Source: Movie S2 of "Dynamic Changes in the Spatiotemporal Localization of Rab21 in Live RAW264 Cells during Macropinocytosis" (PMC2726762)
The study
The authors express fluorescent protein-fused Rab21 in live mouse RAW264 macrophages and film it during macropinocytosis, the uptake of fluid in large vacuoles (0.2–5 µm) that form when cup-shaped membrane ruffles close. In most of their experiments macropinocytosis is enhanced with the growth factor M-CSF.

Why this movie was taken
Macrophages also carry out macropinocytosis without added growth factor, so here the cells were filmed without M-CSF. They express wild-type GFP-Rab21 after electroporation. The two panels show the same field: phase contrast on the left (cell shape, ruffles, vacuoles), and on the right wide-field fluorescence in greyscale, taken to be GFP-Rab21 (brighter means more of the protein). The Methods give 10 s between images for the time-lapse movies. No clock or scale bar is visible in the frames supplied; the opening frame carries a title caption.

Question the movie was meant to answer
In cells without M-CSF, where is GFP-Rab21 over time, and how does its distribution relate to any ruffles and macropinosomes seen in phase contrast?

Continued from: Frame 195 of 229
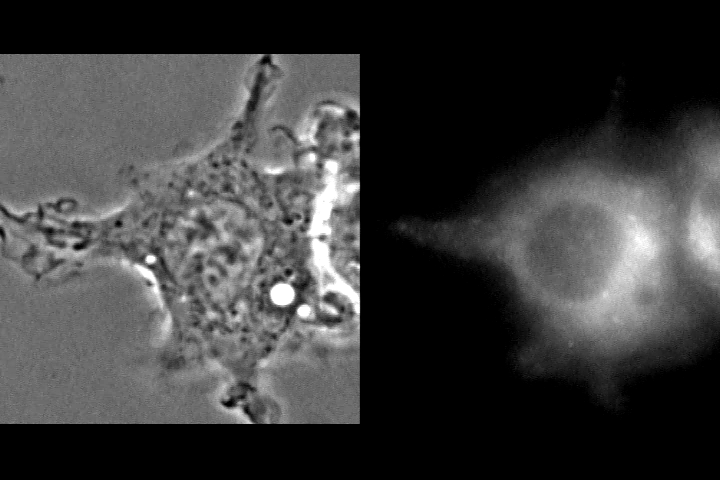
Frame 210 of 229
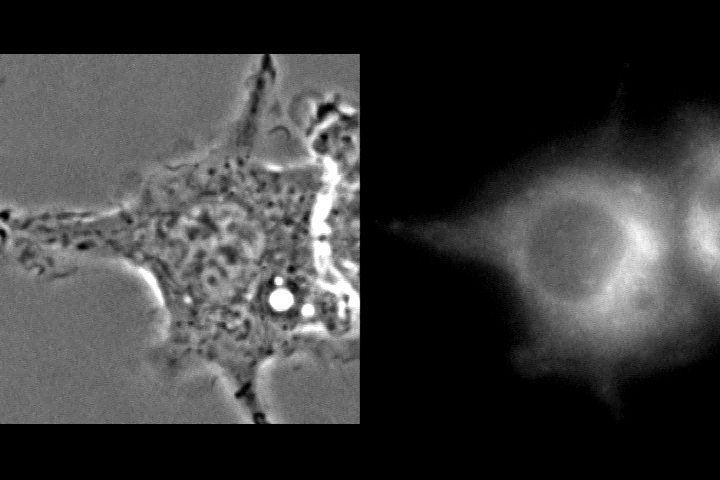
A small bright body now separates from the inner edge of the largest macropinosome, perhaps a piece shed as the maturing vacuole recycles membrane and fluid. A short bright finger stands on the side facing deeper cytoplasm within one image step, shortens to an oval, and ends as a separate round body beside the vacuole, all in three steps, about 30 s. Its attachment at first favours budding. However, the finger appears where the remnant of the small vacuole had dwindled, so it could equally be that remnant, or another vesicle, touching the large vacuole and pulling away. The large vacuole keeps its size, so little volume has left.

GFP-Rab21 still forms no distinct rim on the large vacuole and does not mark the finger. This agrees with Rab21 having left before this step, though haze could hide a thin coat.

The newest macropinosome stays close but distinct from the large one. Behind it, the marginal loop breaks into irregular bright pockets, with closure unproven. The bay's bright body moves only slightly, then vanishes abruptly between two images, perhaps by collapse, fusion or loss of focus, so its closure remains uncertain.

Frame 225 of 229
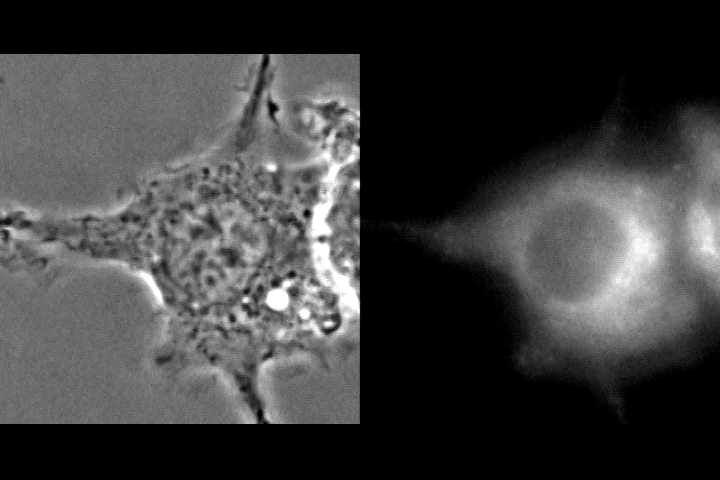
The largest macropinosome stays in place at almost constant size while small bodies come and go at its edge. Since just after closure it has narrowed by only about a tenth, so it is losing volume slowly. Over three image steps, about 30 s, the small body beside it persists for two steps, then gives way to a short oblique streak, and a second small bright body appears on the nuclear side. These may be tubules or vesicles removing membrane and fluid, although unrelated endosomes could be passing. GFP-Rab21 forms no distinct rim, and the dark disc fades further, so no recoating is evident.

The newest macropinosome shifts back toward the margin, elongates against the looped ruffle, then rounds up smaller and dimmer on the ruffle's inner side. It may have contacted a neighbouring pocket or been squeezed by the ruffle. This weakens my picture of steady inward transport. The ruffle tightens to a dark-rimmed cup, its closure unproven.

At a fold beside the concave bay, GFP-Rab21 briefly forms a faint rounded patch without a bright vacuole, probably folded cytoplasm. Overall, Rab21's clear rims followed apparent closure and did not last.

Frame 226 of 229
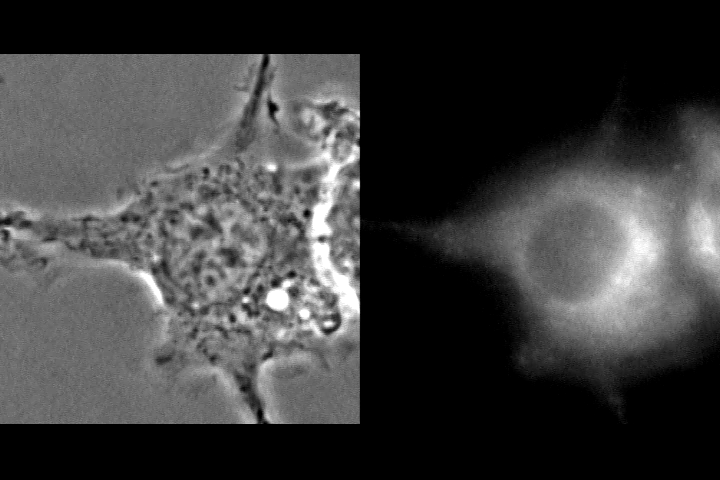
The macrophage shows no measurable change here: its largest macropinosome, the smaller vacuole beside it, the dark-rimmed cup at the margin facing the neighbouring cell and the GFP-Rab21 pattern all match the previous frame. This is probably the same image held for another movie frame, so the lack of movement is not evidence that trafficking or ruffling has paused.

The state of the system therefore stands as before. The large vacuole remains filled with phase-bright fluid but has no distinct Rab21 rim, while the protein stays in the diffuse and perinuclear pools. That still fits Rab21 having left a macropinosome that itself persists, although wide-field haze could hide a thin coat. Whether the marginal cup seals, and whether the small bodies near the large vacuole came from it, remain open.

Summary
Without added M-CSF, the RAW264 macrophage drives its own macropinocytosis. Membrane ruffles, presumably actin-driven, fold at several margins; most collapse, but some close around fluid. In human macrophages, such constitutive uptake depends on calcium-sensing receptors acting through PI3K, phospholipase C and Rac or Cdc42 [PMC4823870]; none of these is reported here. At 10 s per image, with each image held for five movie frames, the movie spans about 7.5 min.

By about 1.5 min (frame 45), a ring beside the tapered process became a round, phase-bright macropinosome. It moved to the nuclear edge, lost about a quarter of its width (more than half its volume) by 4 min, and disappeared by about 4.5 min. A second vacuole formed near the lobe by about 2.5 min. The margin facing the neighbouring cell then supplied several more, including the largest at about 5 min (frame 150), which persisted to the end and narrowed by only about a tenth. Two smaller vacuoles probably fused; others shrank or left focus.

GFP-Rab21 stayed mainly diffuse and perinuclear, with temporary rims on the first, second and largest macropinosomes. This fits a Rab cycling between cytosol and membrane, although the movie shows neither its nucleotide state nor its effectors.

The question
GFP-Rab21 is mostly cytosolic and perinuclear, but it associates transiently with some macropinosomes around or after apparent closure. The first carried a ring from about frames 45 to 75, roughly 60 s, then an ambiguous patch on one side. The second, which the authors did not arrow, carried a fainter ring at about frames 75 to 85 and only an arc by 90. The largest had an arc at frame 150, its clearest complete rim at 165–169, and none by 190, roughly 60 s in all, although the vacuole remained. Ruffles brightened only where folds were thick, so they gave no convincing sign of enrichment.

The movie answers partly: it supports a brief association, but not the exact start, end or generality. Rims were weak against wide-field haze, and closure was inferred without a fluid tracer. The timing agrees with work in RAW264 cells in which Rab21 reaches macropinosomes about a minute after Rab5, before Rab7, and leaves before Lamp1 accumulates [PMC4179697].

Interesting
1. The third, fourth and newest macropinosomes showed no clear Rab21 rim, although the second, of similar size to the third, did. Size alone is therefore an unlikely explanation; recruitment may vary, or haze may hide thin coats. Moderate-to-low confidence that they truly differ. Confocal or TIRF imaging with a fluid tracer and a membrane marker could compare Rab21 per membrane area.

2. The margin facing the neighbouring cell repeatedly produced vacuoles, while the lobe and short process ruffled often but yielded few. This could reflect local PI3K or Rac activity, or contact with the neighbour; the pattern is fairly clear, the cause is speculative. PIP3 and Rac reporters in isolated versus touching cells, with cup success mapped by site, would test it.

3. The first macropinosome shrank much faster than the largest, and its shrinkage became clear as its Rab21 ring was fading. Elsewhere, ion export with osmotic water loss shrinks macropinosomes and precedes budding [PMC9203271]. After the largest lost its rim, a bright finger at its edge became a separate body (frames 195–210); this may be budding, or the remnant of a small neighbour touching and leaving. The size difference is clear, any link to Rab21 is speculative. Faster imaging with a fluid tracer and sorting nexin markers, plus Rab21 depletion, would help.

